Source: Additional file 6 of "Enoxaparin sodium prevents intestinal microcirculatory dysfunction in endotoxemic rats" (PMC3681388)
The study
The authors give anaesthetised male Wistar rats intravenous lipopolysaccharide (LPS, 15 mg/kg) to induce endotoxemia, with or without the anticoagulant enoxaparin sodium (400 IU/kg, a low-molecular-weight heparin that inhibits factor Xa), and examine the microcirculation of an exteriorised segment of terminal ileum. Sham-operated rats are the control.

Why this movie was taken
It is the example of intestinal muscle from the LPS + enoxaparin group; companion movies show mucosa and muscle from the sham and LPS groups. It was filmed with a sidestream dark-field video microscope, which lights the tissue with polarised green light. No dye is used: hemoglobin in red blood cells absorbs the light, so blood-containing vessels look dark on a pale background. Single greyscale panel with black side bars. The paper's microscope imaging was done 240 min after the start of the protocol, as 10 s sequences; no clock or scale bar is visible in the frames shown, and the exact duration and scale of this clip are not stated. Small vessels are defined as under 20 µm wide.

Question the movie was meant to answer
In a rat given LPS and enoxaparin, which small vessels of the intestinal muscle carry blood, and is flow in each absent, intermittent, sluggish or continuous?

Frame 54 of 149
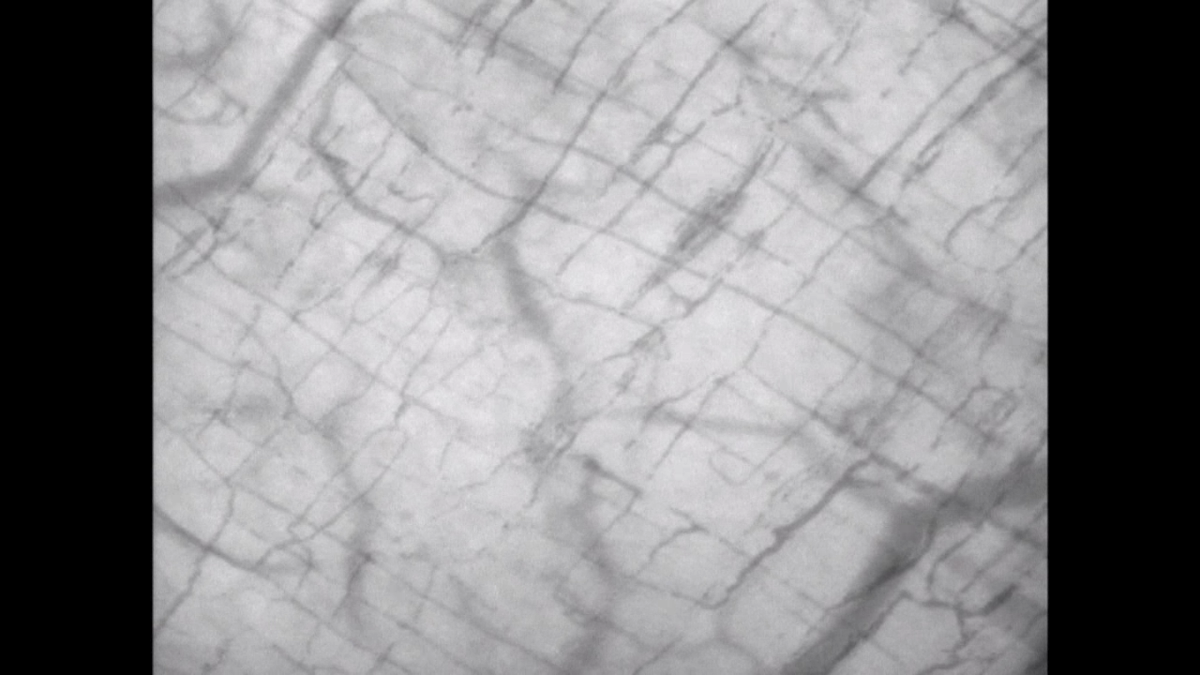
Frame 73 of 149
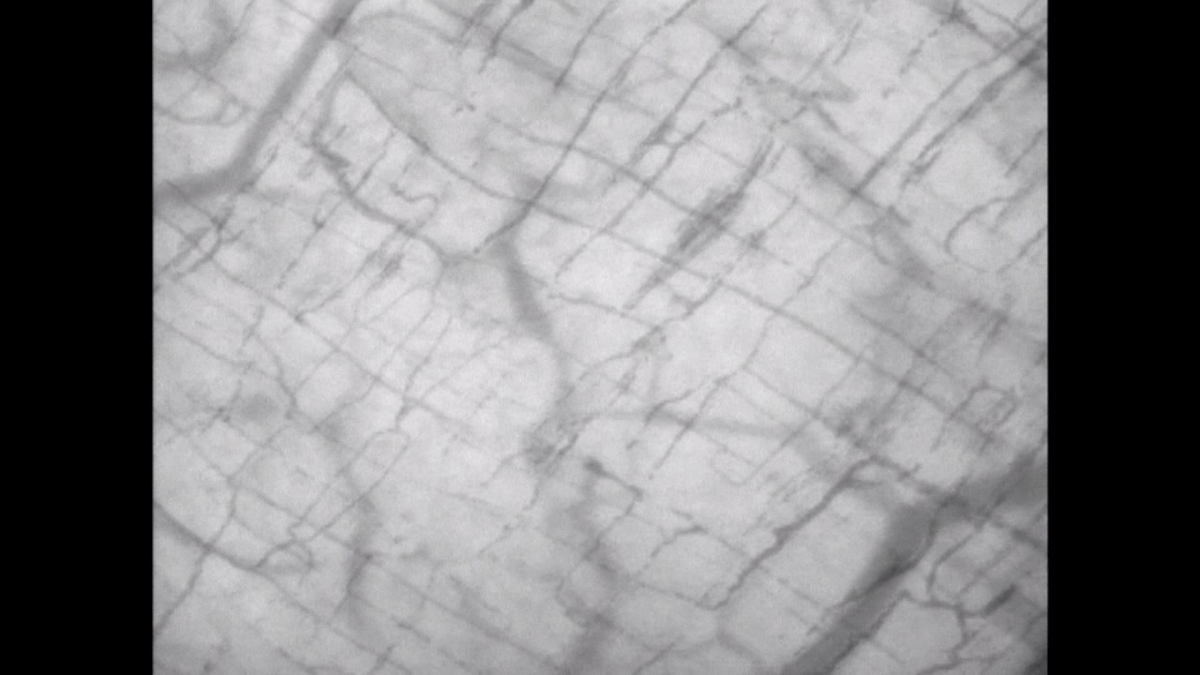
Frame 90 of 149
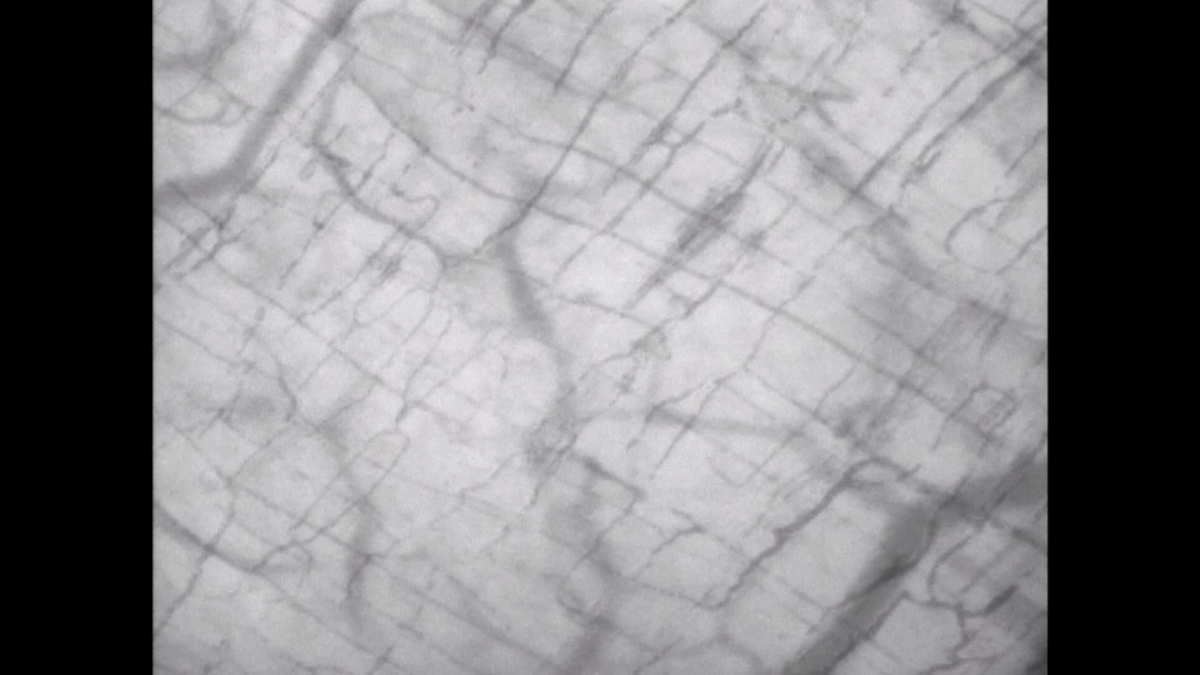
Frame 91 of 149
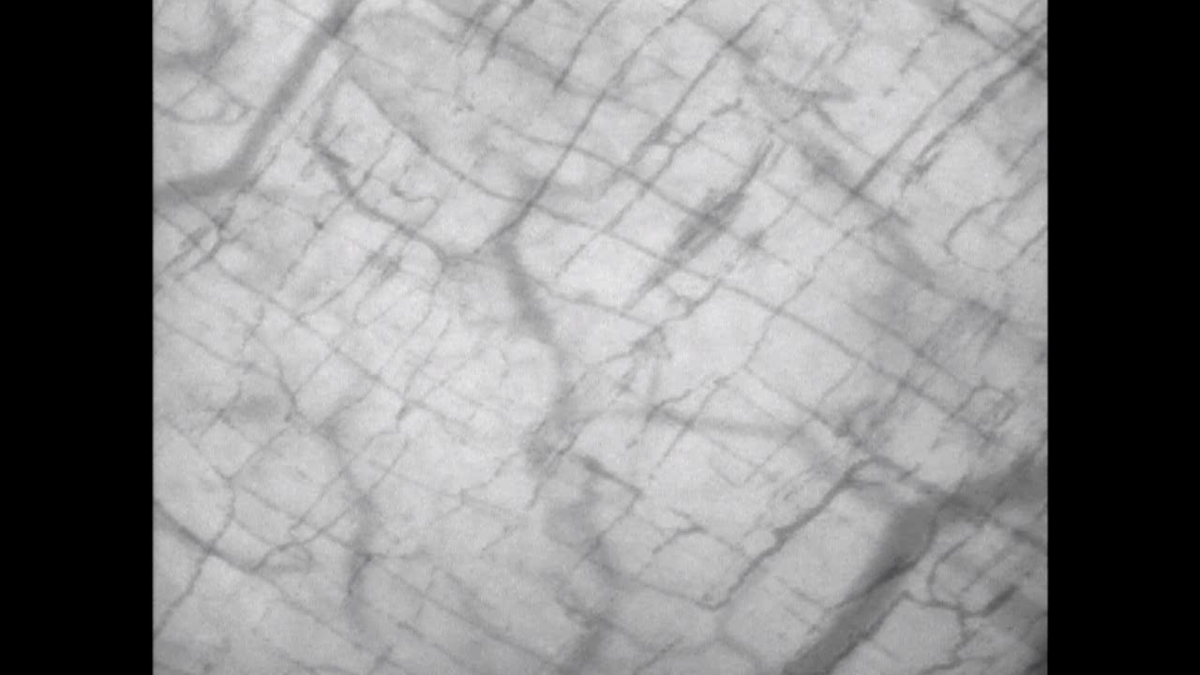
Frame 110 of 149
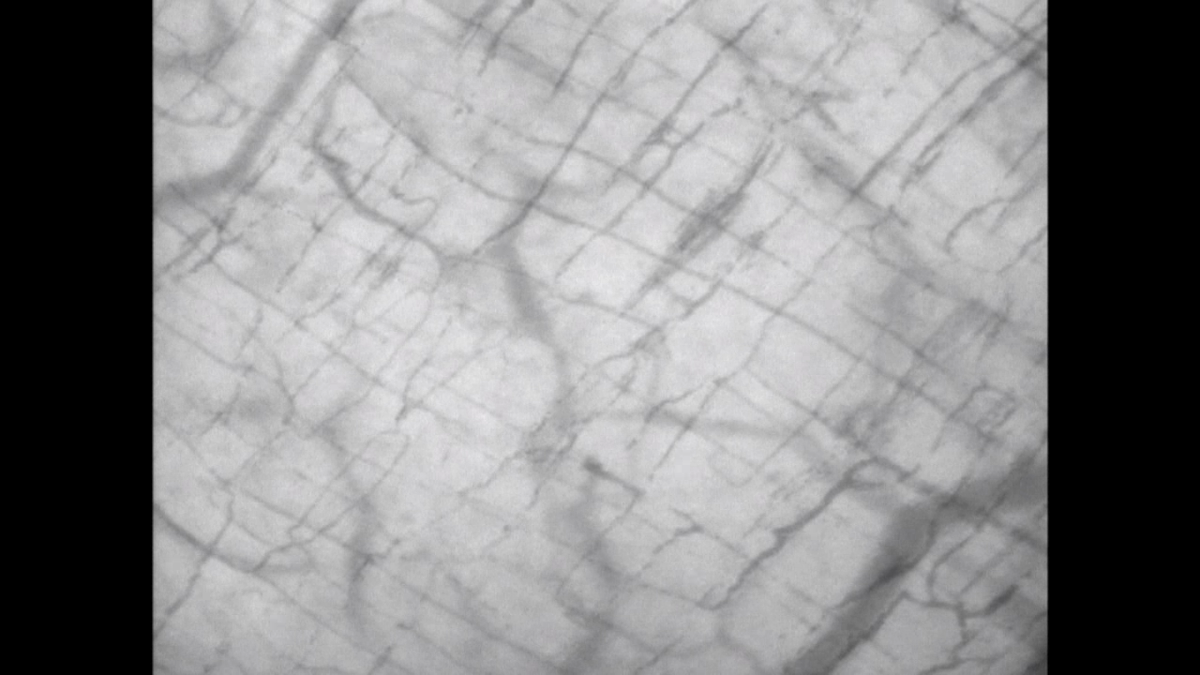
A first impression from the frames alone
Two daughters of one bifurcation trade flow reversibly without stopping. Tracked red-cell speed in the C-shaped capillary falls from about 0.6 to 0.4 width per frame near frame 90 and then rises to about 0.8, while the sister goes from about 0.5 to 0.7 and back to about 0.4. Opposite changes imply redistribution between two downstream paths, not only a change in shared inflow. No vessel visibly changes width, so an intermittent leukocyte or cell cluster downstream, shifting cell content, or tone outside focus are all possible (inference).

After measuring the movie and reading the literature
Neighbouring capillaries speed up and slow in opposition
In gut muscle of one rat given endotoxin and an anticoagulant, red cells slowed in one capillary while speeding up in its sister and then swapped back once, and tracking elsewhere in the same field suggests, without proving, that this belonged to a wider shift of flow.

The tests that would settle the cause are missing: no sham or LPS movie could be tracked, feeding arterioles and pressures were not seen, and flux balance at the branch was not established. What follows rests on one pair, one exchange and one movie.

The exchange itself is real. From a base near (463,493), a C-shaped capillary and a sister both carry cells away. The C falls from 3.6 to about 2.2 px per frame around frames 83-89, then reaches 4.4 by frame 131. The sister goes from 2.6 to 4.7 and back to 2.5. Separate halves of the C agree (r=0.97), and flow never stops. C and sister correlate at -0.52 to -0.85 depending on the segments used, with p=0.035 for one choice. For the first 35 frames both slow together, so opposition is not constant. A colour step at frames 90/91 is present, but the change starts earlier and streaks cross it.

The proposed trade between two branches is only partly supported. The C+sister speed sum is nearly flat, as a trade predicts. But the feeder rises from about 10 to 14-15 px per frame while the C slows, so inflow is not fixed. That points away from a block of the C alone, if the vessels connect as they appear to.

Elsewhere, 33 of 151 segments could be tracked. Nine of nine in the lower left move with the C and seven of eight in the upper right against it; the other eleven outside the pair's area are mixed, four with and seven against, including clear exceptions. Shared variance exceeds 500 surrogates, which however ignore dependence between neighbours. A wider shift in pressure balance is my best reading at about 45%. Red-cell partition, a plug elsewhere and chance remain open. Cell content does not predict speed consistently. Several larger vessels change calibre slightly, by amounts that focus could explain, so vasomotion is neither shown nor excluded.

The source paper scores flow by category and reports no speed over time; its figures 4 and 5 were opened, figures 1-3 were not. Negatively correlated daughters are known from simulations of brain capillaries, oscillating networks from earlier work cited in a check, and vasomotion as a driver in muscle from a check. This is a new case of a known kind; no link to LPS or enoxaparin can be claimed.

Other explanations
1. Self-generated redistribution by uneven red-cell partition at branches (about 25%). For: dense far-half C goes with slow C (r=-0.40), and simulations give negatively correlated daughters. Against: whole-C content v speed 0.13, near-half +0.50, content difference v speed difference -0.12. A network-wide version is not excluded.
2. Transient plug or its release downstream (about 12%). A plug below C alone should lower feeder speed, which rose. Release on the sister side fits the node, less easily the distant segments. No plug was seen; no cell label exists.
3. Chance alignment of slow fluctuations (about 10%). One exchange only; pair p=0.035; regional counts post hoc.
4. Muscle contraction or strain (about 5%). Areal strain changes about 0.6%; r with C is -0.50 detrended, 0.10 raw.
5. Tracking, splice or codec artefact (about 3%). Opposed signs, gradual onset and separate pixel sets argue against it.

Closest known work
Nearest, passages opened: PMC6750893. Brain capillary simulations with in vivo data; its Fig 1E text describes negatively correlated daughter velocities fluctuating at a diverging bifurcation, caused by alternating red-cell distribution, and cites earlier simulations. Same: sign and setting of the fluctuation. Different: simulated example in brain; here measured in gut muscle, with feeder speed also changing and no clear content-speed relation. What is left as new is one in vivo example in gut muscle and a tentative wider pattern.
PMC9270315, passages opened: theory of self-sustained oscillations; its introduction cites in vivo, in vitro and model reports that I did not open.
PMC6345695, passages opened: hamster skeletal muscle arteriolar vasomotion, 0.05-0.22 Hz, redistributes capillary flow. A plausible driver; no paired capillary tracking in the passages read.
PMC9547063 (opening only): lasting flow steal after pericyte loss in brain.
PMC7571285 (opening only): redistribution in artificial networks.

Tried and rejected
Other C-shaped vessels at (950,240) and lower right lacked the trackable shared base.
Cell content as cause: weak and inconsistent.
Calibre: detrended SD 0.6-2.4% in eight larger vessels. Not all flat: the upper-left vessel narrows steadily from 19.1 to 17.2 px with fading contrast, the lower-left trunk dips from 19.9 to 18.7 px (detrended r with C 0.51), and the mid-diagonal (0.71), left arcade (0.61) and upper-left (0.55) vessels covary with C at about 2% or less. Focus or drift could do this, so vasomotion in frame is neither shown nor excluded. C and sister apparent widths vary 3-5%, r about -0.2 (a check gave no output).
Strain: a check.
Feeder speed saturated at the first search limit and was redone. The two redone runs disagree in detail: 12.75 in a check at frame 130 v 11.25±1.1 in a check at frame 135. West peaks are low (0.12-0.48, errors up to 1.9); southeast has tracking failures (3.4 at about frame 87 and 3.7 in a check at frame 77).

